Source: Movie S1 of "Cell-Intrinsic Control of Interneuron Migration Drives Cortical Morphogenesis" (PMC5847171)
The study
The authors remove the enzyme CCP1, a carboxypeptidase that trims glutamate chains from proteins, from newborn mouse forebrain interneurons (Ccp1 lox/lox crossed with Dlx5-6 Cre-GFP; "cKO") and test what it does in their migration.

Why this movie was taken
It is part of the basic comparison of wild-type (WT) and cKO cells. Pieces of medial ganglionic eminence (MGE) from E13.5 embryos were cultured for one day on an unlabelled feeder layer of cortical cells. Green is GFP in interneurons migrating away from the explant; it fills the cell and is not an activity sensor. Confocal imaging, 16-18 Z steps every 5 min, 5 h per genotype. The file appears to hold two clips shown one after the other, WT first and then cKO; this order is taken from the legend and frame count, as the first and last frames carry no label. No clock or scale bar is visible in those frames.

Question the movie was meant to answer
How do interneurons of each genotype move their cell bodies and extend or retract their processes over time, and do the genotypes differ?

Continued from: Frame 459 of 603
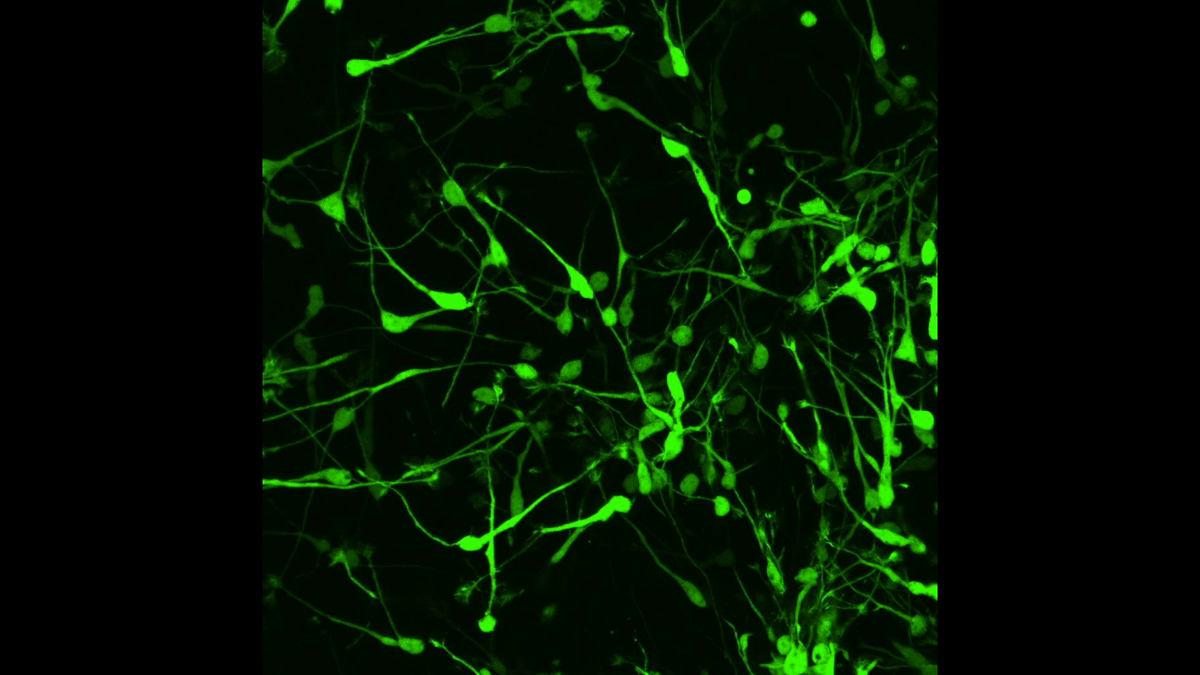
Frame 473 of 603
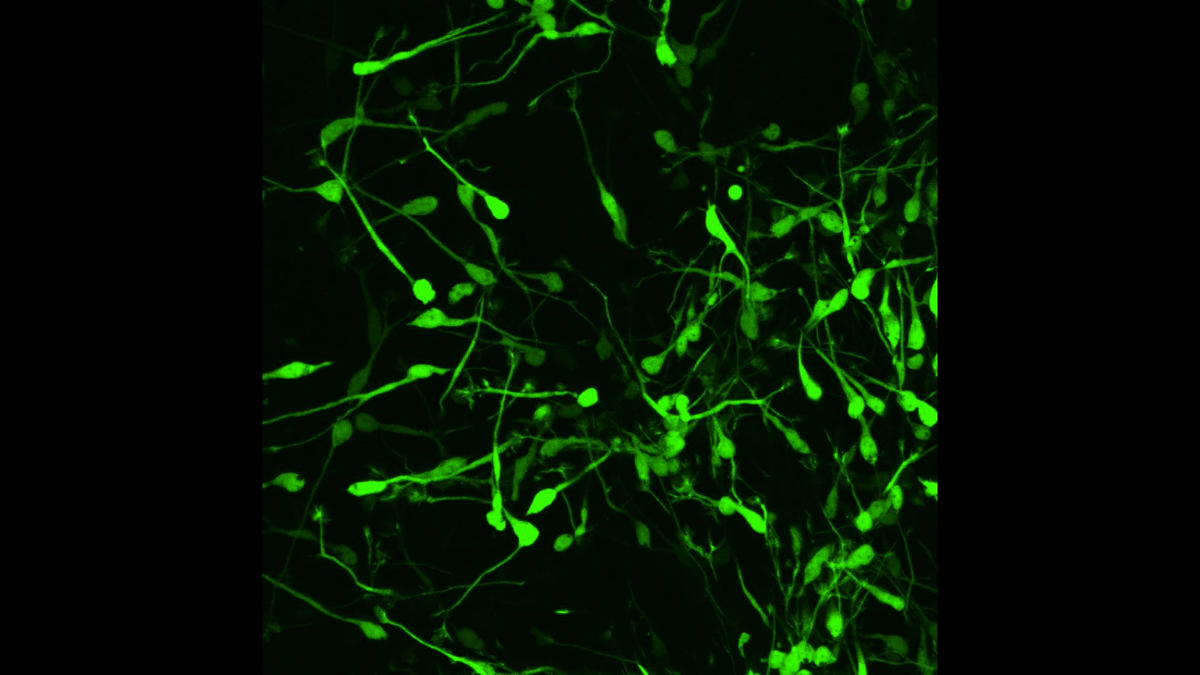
These cKO neurons still switch individually between waiting and translocation, and crossing another cell does not stop them. In the lower group, two neurons advanced on opposing paths, touched and apparently slid past each other; one now points along a long, thin process away from the encounter. A third soma leapt toward the same crossing, then only crept.

Above the central cluster, a bright neuron advanced soma and growth cone together, its process keeping nearly the same length, before slowing and rounding up. In contrast, the neuron near the motionless sphere waited, leapt with a drawn-out rear, then advanced more slowly. Another waited until a swelling appeared just ahead of its soma, then made a short move and rounded up, consistent with centrosome/Golgi positioning before nuclear pulling.

One soma escaped the cluster along its process, while another cell thickened and lengthened a branch the opposite way without its soma leaving. Tip growth therefore remains separable from nuclear movement without CCP1; altered frequency or step size still needs measurement.

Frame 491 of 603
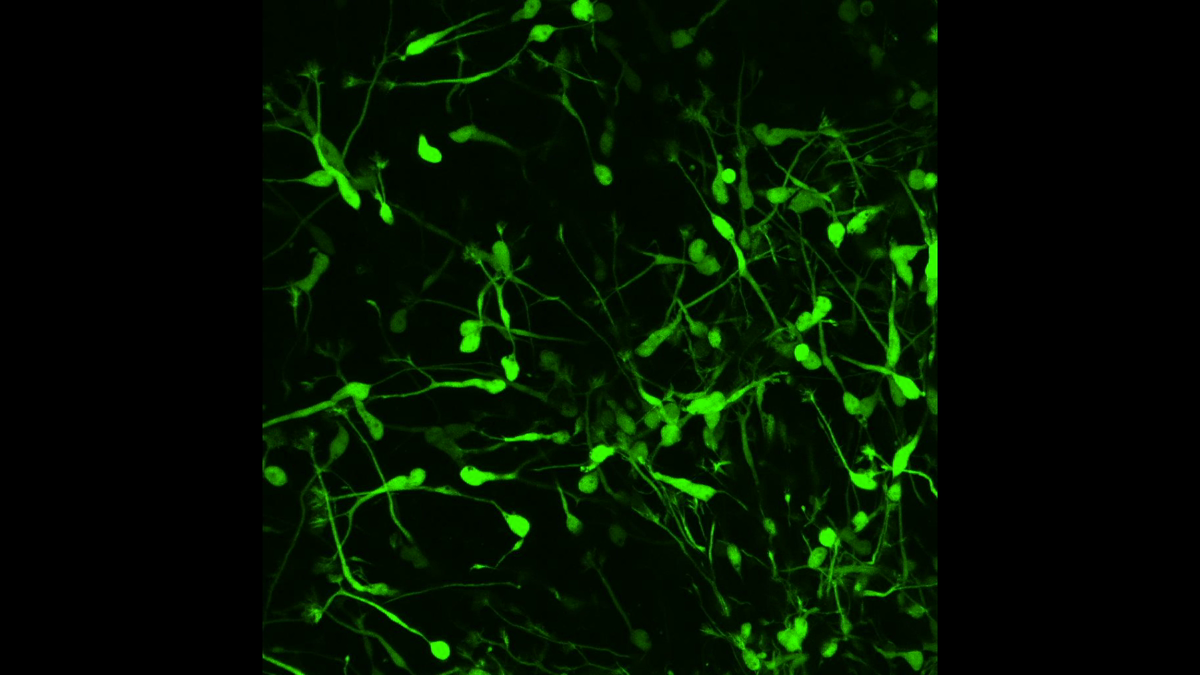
These cKO neurons still separate polarity decisions from nuclear movement. In the lower crossing pair, one cell's soma barely moved while it withdrew the long process pointing away from the encounter to a short, kinked stub. An arched process on the other side persists, so that cell is probably choosing a new leading side.

Its former partner went on away from the crossing in modest, uneven steps. The third neuron, which had stalled at the crossing, advanced soma and growth cone together in successive steps instead, slowing as its tip splayed near another neuron. On the way it passed a neuron at right angles to it. That cell's soma had waited while its process extended and forked, then jumped and slowed, so pause-and-jump and near-continuous movement still coexist without CCP1.

At the upper left, one soma travelled steadily up its shortening process until it lay beside a neighbour. A nearby bright neuron leapt as its process shortened, ending as a compact soma without a visible process. Perhaps it used up its leading process before repolarizing, although the process may have left the imaged volume.

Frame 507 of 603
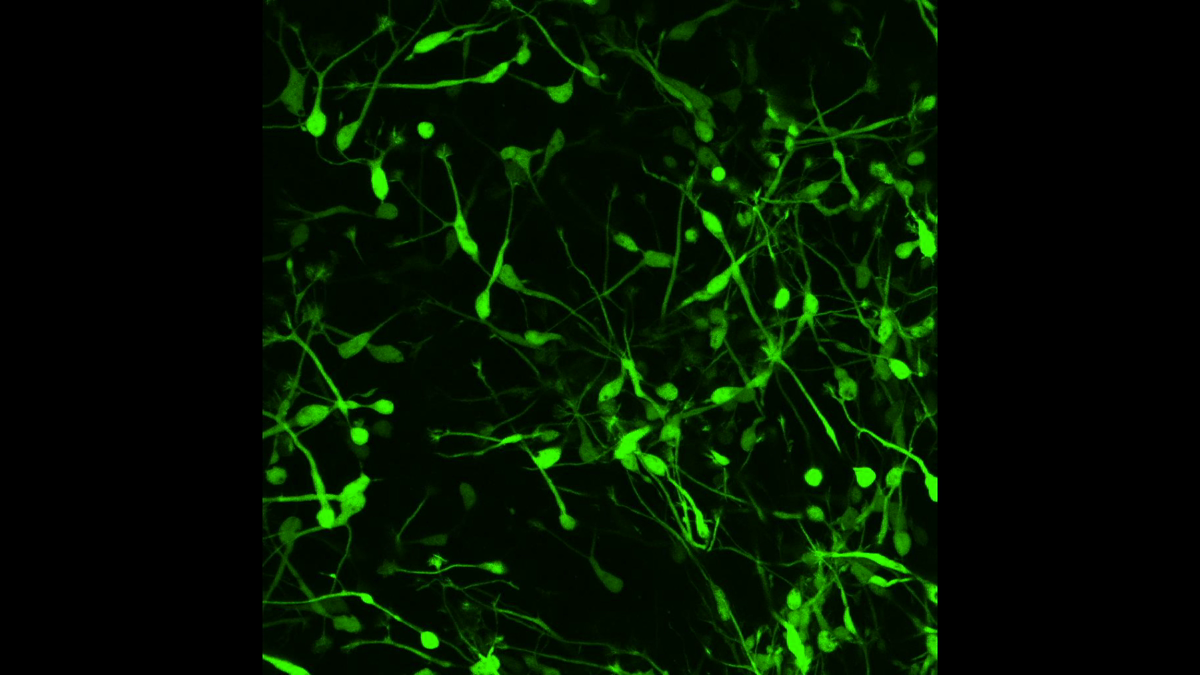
One cKO neuron has now committed to a new direction, supporting the earlier guess about the lower crossing pair. Its kinked stub disappeared, and its soma travelled back along the arched process, slowing as it met another soma. Repolarization, followed by renewed nuclear translocation, therefore still occurs without CCP1.

Near the middle, one of two adjacent neurons had a swelling well ahead of its soma. The nucleus-bearing soma advanced to about that place, then continued as a stretched spindle toward its forked tip. This again fits centrosome/Golgi advance before nuclear pulling. Its neighbour barely moved at first and only later stretched and began to climb.

Below them, another soma leapt along its forked process, crept, then made a second large move, so large jumps persist.

The compact soma at the upper left became a smooth sphere without regrowing a visible process, weakening my suggestion that it was about to repolarize; rounding up through damage or death is possible.

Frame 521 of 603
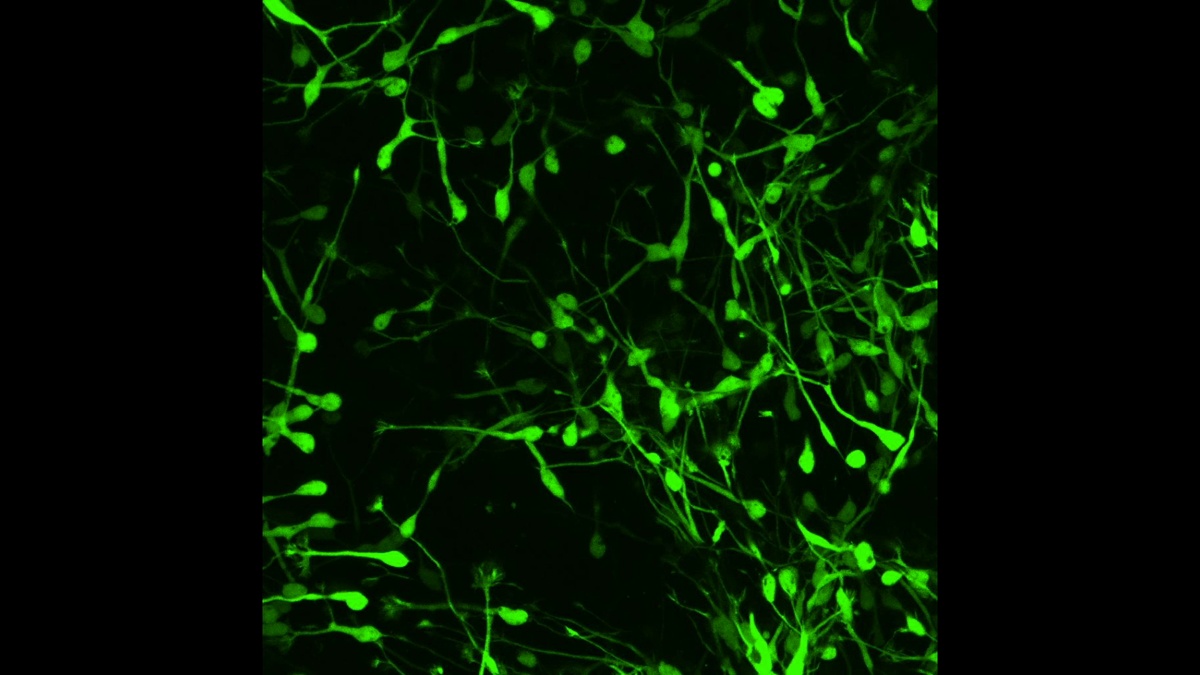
These cKO neurons still extend first and move the nucleus later. Near the lower left, one cell's growth cone advanced while its soma waited; the soma then stretched and leapt, leaving a compact body behind a long process. At the sparse right side, another soma stayed put as its process lengthened, leapt, then slowed. Both fit delayed but effective forward pulling and rear contraction, so CCP1 is not essential for either.

The middle pair has reversed roles: the earlier leader moved briefly and stalled, while its neighbour kept climbing until their somata drew level, so pausing remains cell-specific. In the central group, another soma moved in modest steps toward its neighbours while keeping a long rear process, so translocation can precede rear withdrawal.

At the upper left, the growth cones of two neurons closed on the smooth sphere from opposite sides and wrapped around it. Over about 15 min it dimmed and shrank between them, then was gone, and both processes remained in place and kept growing. The growth cones may have broken up or taken in a dead cell, but the sphere could also have detached or left the imaged volume. Pause lengths still need counting before calling a genotype difference.

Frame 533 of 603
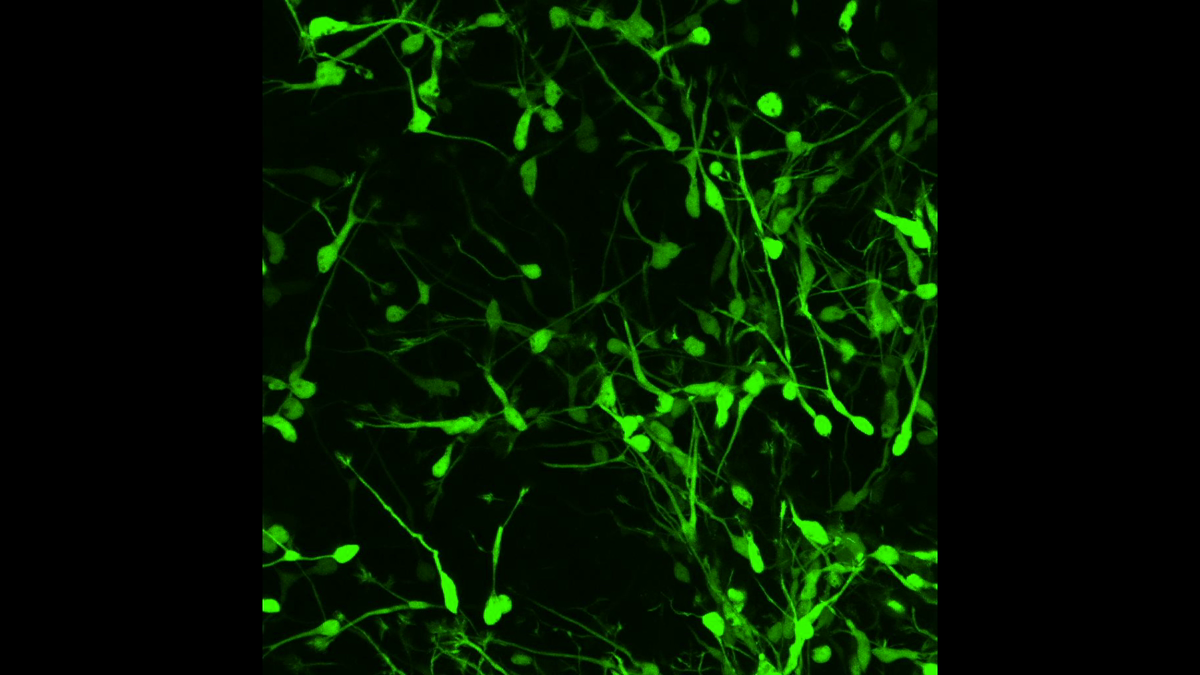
These cKO neurons take their nuclear jumps in turn, even side by side. In the right-hand pair, one soma leapt first and then almost stopped. Its neighbour still had a round soma with a swelling ahead on the process. That soma then reached the swelling as a stretched spindle, rounded up and slowed. This again fits centrosome/Golgi advance before nuclear pulling, so that sequence probably survives without CCP1.

At the lower edge, two growth cones kept extending along diverging paths before their somata came into view and followed, one ending stretched. To the left, a neuron advanced its soma in modest steps faster than its tip, shortening the process between them. The cell below it made one large move, then stalled.

Near the top, a two-lobed body came apart as two neurons. One stretched along its own leading process, detached and leapt away in successive 5 min steps, leaving a round soma without a visible process that hardly moved: contact released by nuclear movement. The small motionless sphere persists, consistent with dead material. Step size and pause length still need measuring.

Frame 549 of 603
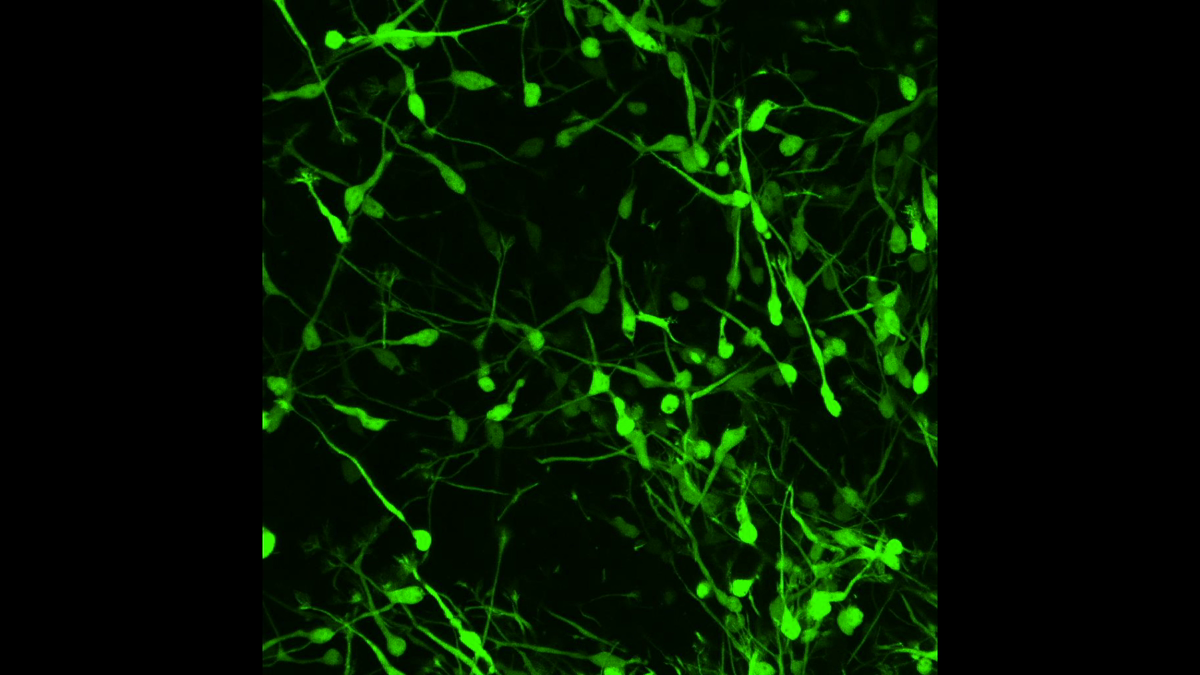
These cKO neurons move their nuclei along overlapping paths in close succession. On the right, a round soma waited behind a thickened leading process, then leapt along it and slowed. In the same 5 min the soma behind it, previously paused, moved up into about the place just vacated and nearly stopped. Beside them, another neuron held a swelling ahead of its soma for much of the interval before the soma advanced to it and stretched. Forward pulling therefore probably engages late but effectively without CCP1.

At the lower left, soma and tip took turns: the spindle-shaped soma advanced and rounded up while its growth cone barely moved, then the tip extended a long way as the soma slowed. That probably marks a return to exploration.

The neighbouring two-lobed body separated, so touching cells are likely. One soma shrank and disappeared, leaving a faint process; departure from the imaged volume or fragmentation could explain this. These sequences resemble WT, but do not exclude changed jump frequency or size.

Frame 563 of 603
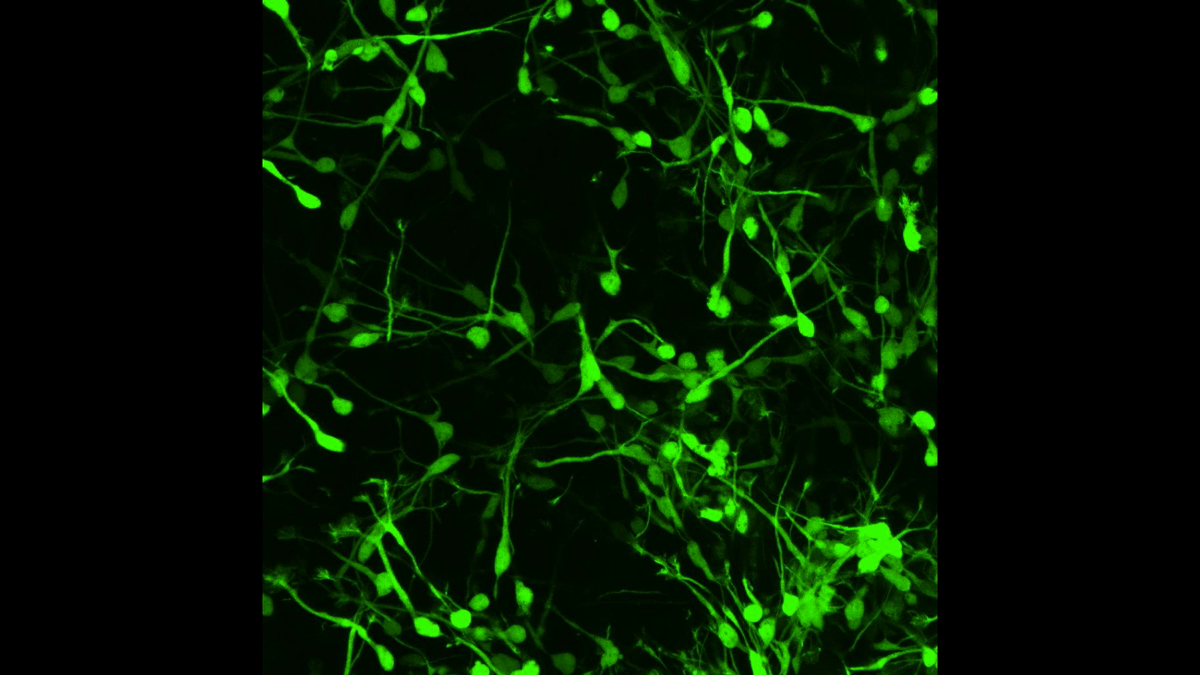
These cKO neurons still run the full extend, wait, leap and slow cycle. At the left edge, one growth cone advanced far while its soma stayed put; the soma then followed in steps, the last ones larger. Lower down, a round soma behind a long process began slowly, leapt about two soma lengths in 5 min, roughly a third of the way up it, slowed and rounded up, then moved again as the process ahead shortened. The right-hand neuron with a long process did the reverse: an immediate leap, then creeping. Forward pulling and rear contraction probably still engage in bursts without CCP1, at cell-specific times.

Another growth cone crossed the sparse region before its soma came into view. A central soma climbed to its fork and stalled, its direction perhaps unsettled.

In the dense lower corner, somata converged on a shared meeting point and now form a tight group with radiating processes. This could reflect adhesion or merely crowded paths, and saturated GFP hides their borders. A genotype difference still requires counts.

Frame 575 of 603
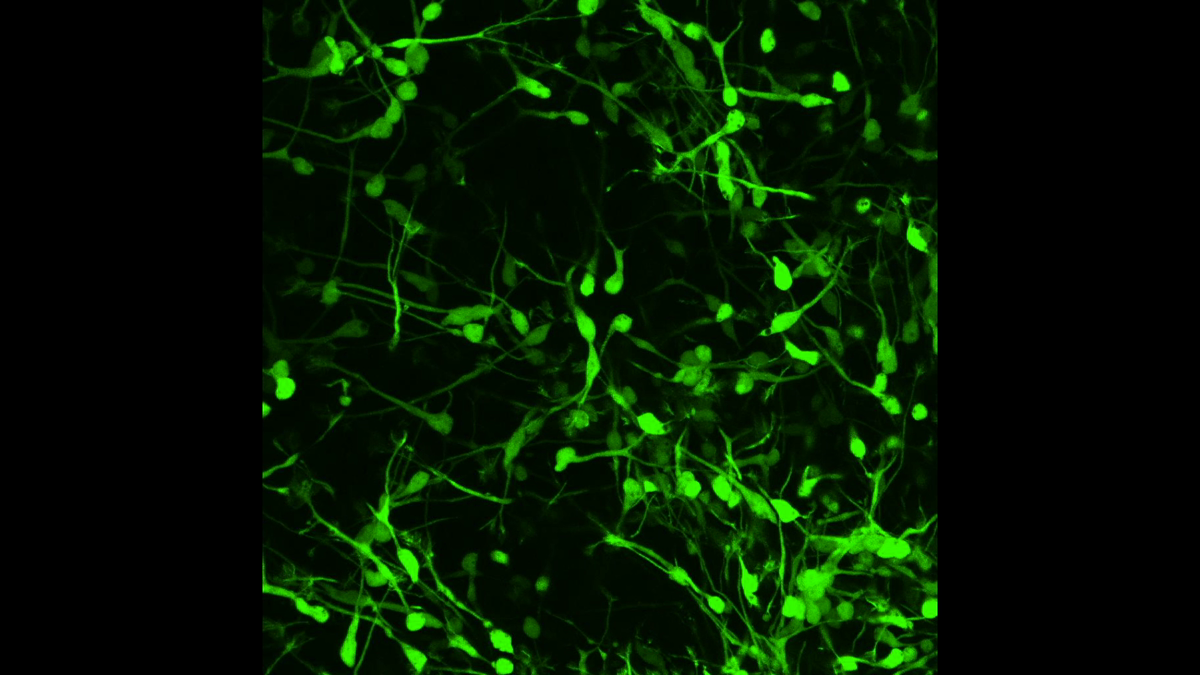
These cKO neurons can leave a tight group as readily as they gathered in it, which weakens my adhesion explanation and favours crowded paths or only transient contact. In the dense lower corner, processes reached outward while the group stayed compact; two somata then emerged in different directions and kept advancing, one ending spindle-shaped behind its process. Forward pull and rear contraction probably suffice to release nuclei from contact without CCP1.

Above them, one soma waited, stretched up its leading process, then rounded up and nearly stopped as that process shortened. Its neighbour with a long diagonal process crept, made a larger advance and slowed again. At the left edge, another soma leapt, then halted against a second cell.

In the lower middle, a growth cone pushed into open space as a thickening appeared well ahead of a nearly stationary soma. This could be the centrosome/Golgi swelling before a jump, or an overlapping cell.

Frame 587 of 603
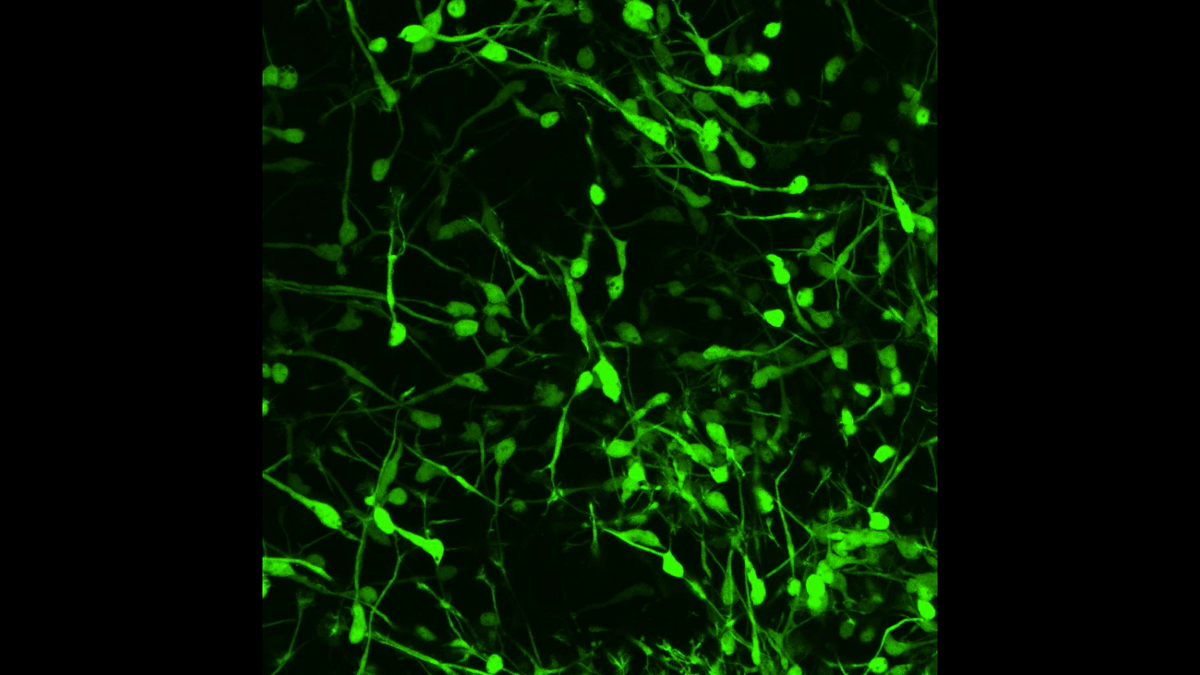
These cKO neurons still time their nuclear jumps individually, even when side by side. Of two adjacent somata near the middle, one leapt up its leading process, then crept, while its neighbour stayed put behind a persistent process. Below them, a bright soma waited for most of the interval and ended stretched farther toward the group above, probably after one abrupt translocation. Late, burst-like pulling and rear contraction therefore remain possible without CCP1.

In the lower middle, the thickening I considered a pre-jump swelling looks more like an overlapping cell: both bodies long stayed nearly still, then advanced, leaving a spindle ahead and a compact soma near where the thickening had been. They apparently share a path.

At the lower left, one soma made a large advance and slowed as it closed on the neuron ahead. Above them, a process extended far from the edge before its stretched soma came into view, again tip first, nucleus later.

